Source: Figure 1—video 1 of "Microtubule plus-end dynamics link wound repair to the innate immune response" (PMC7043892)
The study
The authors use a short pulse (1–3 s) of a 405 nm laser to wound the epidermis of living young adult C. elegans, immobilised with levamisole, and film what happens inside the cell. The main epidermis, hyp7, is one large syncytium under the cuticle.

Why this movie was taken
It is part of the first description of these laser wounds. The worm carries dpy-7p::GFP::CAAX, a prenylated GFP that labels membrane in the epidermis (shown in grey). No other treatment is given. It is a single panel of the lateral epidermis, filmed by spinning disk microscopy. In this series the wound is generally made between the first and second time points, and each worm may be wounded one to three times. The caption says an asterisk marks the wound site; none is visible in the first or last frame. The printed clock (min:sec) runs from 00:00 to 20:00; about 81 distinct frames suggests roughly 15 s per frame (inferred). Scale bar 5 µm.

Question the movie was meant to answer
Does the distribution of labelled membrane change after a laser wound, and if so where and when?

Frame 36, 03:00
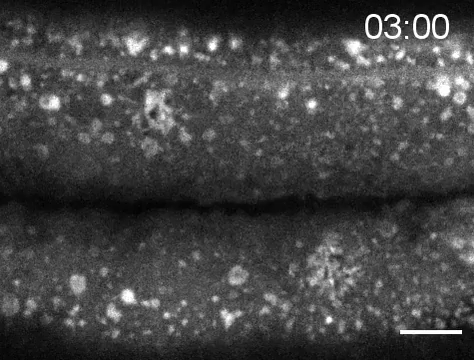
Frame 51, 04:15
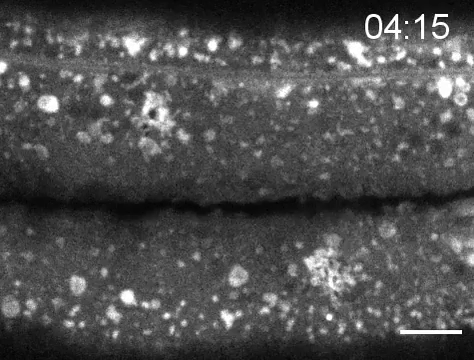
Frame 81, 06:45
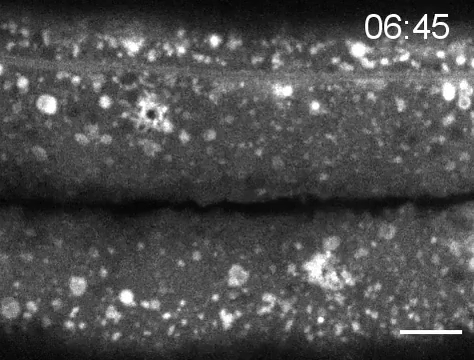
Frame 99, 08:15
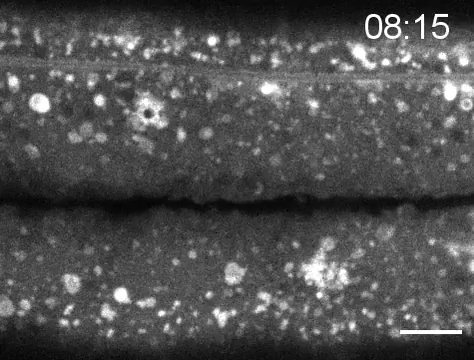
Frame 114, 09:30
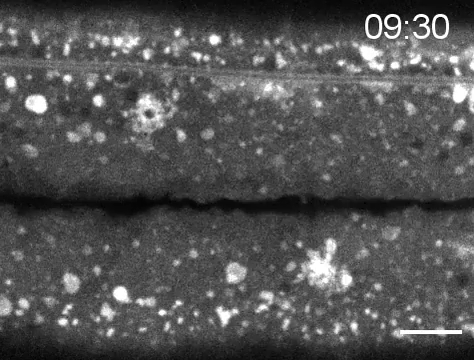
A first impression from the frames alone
A stable round unlabelled hole with a membrane collar and radial spokes persists about ten minutes, then fills. Seen: from about 03:00 the cluster surrounds one round hole about 0.75 µm wide. It keeps its place while the collar changes from lobed to ringed to spoked. It narrows to about 0.5 µm by 11:45-12:00 and is gone by 12:45, and it does not return in later sharp or blurred sections (13:45, 14:30, 16:30). The last step occurs with the seam edges about equally blurred, so refocusing is a poor explanation. Inference: this could be delayed closure of a breach, resorption of a damaged core or plug, or collapse of a vacuole formed at the wound. The long stable phase followed by infilling looks like two steps. The radial spokes could follow microtubules or folds drawn inward.

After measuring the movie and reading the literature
One membrane-ringed wound hole holds, then fills
At one of two laser wounds in worm skin, labelled cell membrane surrounded a single small dark hole that kept nearly the same size until about 11 minutes and had filled by about 13 minutes, but whether this was an open breach was not tested.

No test here could show what the hole is: membrane and actin were not filmed together, no dye was used, and there is one focal plane. What follows is one wound described, then an inference.

When a laser injures the worm's skin cell, labelled membrane gathers at the wound. At 1 of 2 wounds in this movie it surrounds a single round dark hole. The hole is 0.72 ± 0.03 µm wide from 03:00 to 09:00, as dark as the unlabelled cleft, fixed in place, and the strongest dark spot in the flank. It then shrinks and its centre reaches collar brightness by 13:15. A two-slope fit breaks at 11:00.

Focus matters. Sharper frames make the hole look smaller, and this explains most of the apparent narrowing between 09:45 and 11:45. It does not explain what follows: at 12:00-13:15 the hole is 8 to 21 SD smaller than focus predicts, and shrinks across frames of similar blur. It is absent in sharp frames at 13:45-14:15. A refocus at 12:00 leaves a change of depth possible. A shallow, dim centre appears later.

The best reading, about even odds, is the open centre of the healing wound, which the paper shows ringed by actin, ARX-2 and EB1. In the actin/microtubule movie the actin-free centre likewise holds at 1.0-1.2 µm to 07:15 and fills by about 09:00, though a dimple remains. The paper's own radius plot is also flat before it falls.

Counts limit this. A stable hole occurs in 1 of 4 membrane-labelled wounds; the second wound here and both PIP2 wounds lack it. Hold-then-fill occurs in 1 of 6 cytoskeletal wounds, though the two Lifeact wounds were filmed too briefly to test filling. A vacuole, a depth change or an unlabelled plug remain possible; the plug is less likely because the paper's scar is bright. The spokes were seen by eye; the source reports radial microtubules at a middle distance, which permits but does not show that link.

The paper shows the CAAX ring and dark centre as stills but gives no time course for the hole in the parts read. Among other papers opened, PMC10176212 already describes membrane at the wound edge, then covering it, and PMC13762749 measures slow closing of larger wounds. What is left as new is one time course. It is real, but a small addition to a known process.

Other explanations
1. Vacuole or large vesicle that collapses or leaves the plane: about 20%. For: small round dark bodies beside the hole at 04:15-06:45; dark-centred vesicles 2 µm below the wound in Fig 1C-D; an actin side hole that keeps its size; several small holes in a GFP::moesin cluster at 20 min. Against: one hole at the wound that narrows inward.

2. Change of section or depth: about 15%. For: single plane; refocus at 12:00 as the rapid narrowing is first seen; focus accounts for most narrowing before that. Against: shrinkage continues over six frames of similar blur, is 8-21 SD below the focus prediction, and the hole is absent in later sharp frames.

3. Unlabelled plug or laser scar, later overgrown: about 12%. For: fixed place and constant width. Against: the source's scar is a bright green spot, whereas this is the darkest point.

4. Bleaching by the pulse: below 1%; the hole outlasts recovery and is smaller than the bleached area.

Spokes: folds or microtubule tracks cannot be separated here. The source does report radial microtubules in a middle zone and orthoradial ones nearest the wound at 10 min, n = 3 (Fig 3F), which makes radial tracks possible, not shown.

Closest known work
PMC7043892 (source, opened): nearest. Same wounds; actin and EB1 rings around a dark centre that closes, and stills of a CAAX ring and dark centre. Left as new: a time course for one CAAX hole.

PMC10176212 (opened at search passages): same epidermis, needle wounds; PH::GFP recovers at the wound edge in minutes and eventually covers the wound; myr::mKate2 rises at the edge from 15 min to 3 h. Same: edge first, cover later. Differs: needle, longer scale, no sub-micron steady hole in the passages read.

PMC13762749 (opened at search passages): large needle wounds, membrane wound diameter at 5 min, 1 h and 3 h, and dye entry. Same: slow closing. Differs: size and time points.

PMC7855202 (opened at search passages, review): early actin closure, later membrane repair by ESCRT, SYX-2 and EFF-1; cites Meng et al. 2020, not found and not read.

PMC7895973, PMC10964951: abstracts only.

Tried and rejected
My first claim that narrowing clearly starts at 09:00, before the refocus: withdrawn, since focus explains most of it. My first claim that the source gives no support to radial microtubules: withdrawn (Fig 3F). General recurrence: rejected by the counts. Drift off the hole: rejected. Failed or weak: first pixel scale; PIP2 diameters, where scale-bar detection failed, so judged by eye; second-wound asterisk not located, so a fixed search box was used, which finds shifting minima up to contrast 0.42, not one fixed hole. Diameters after 13:00 are noise.

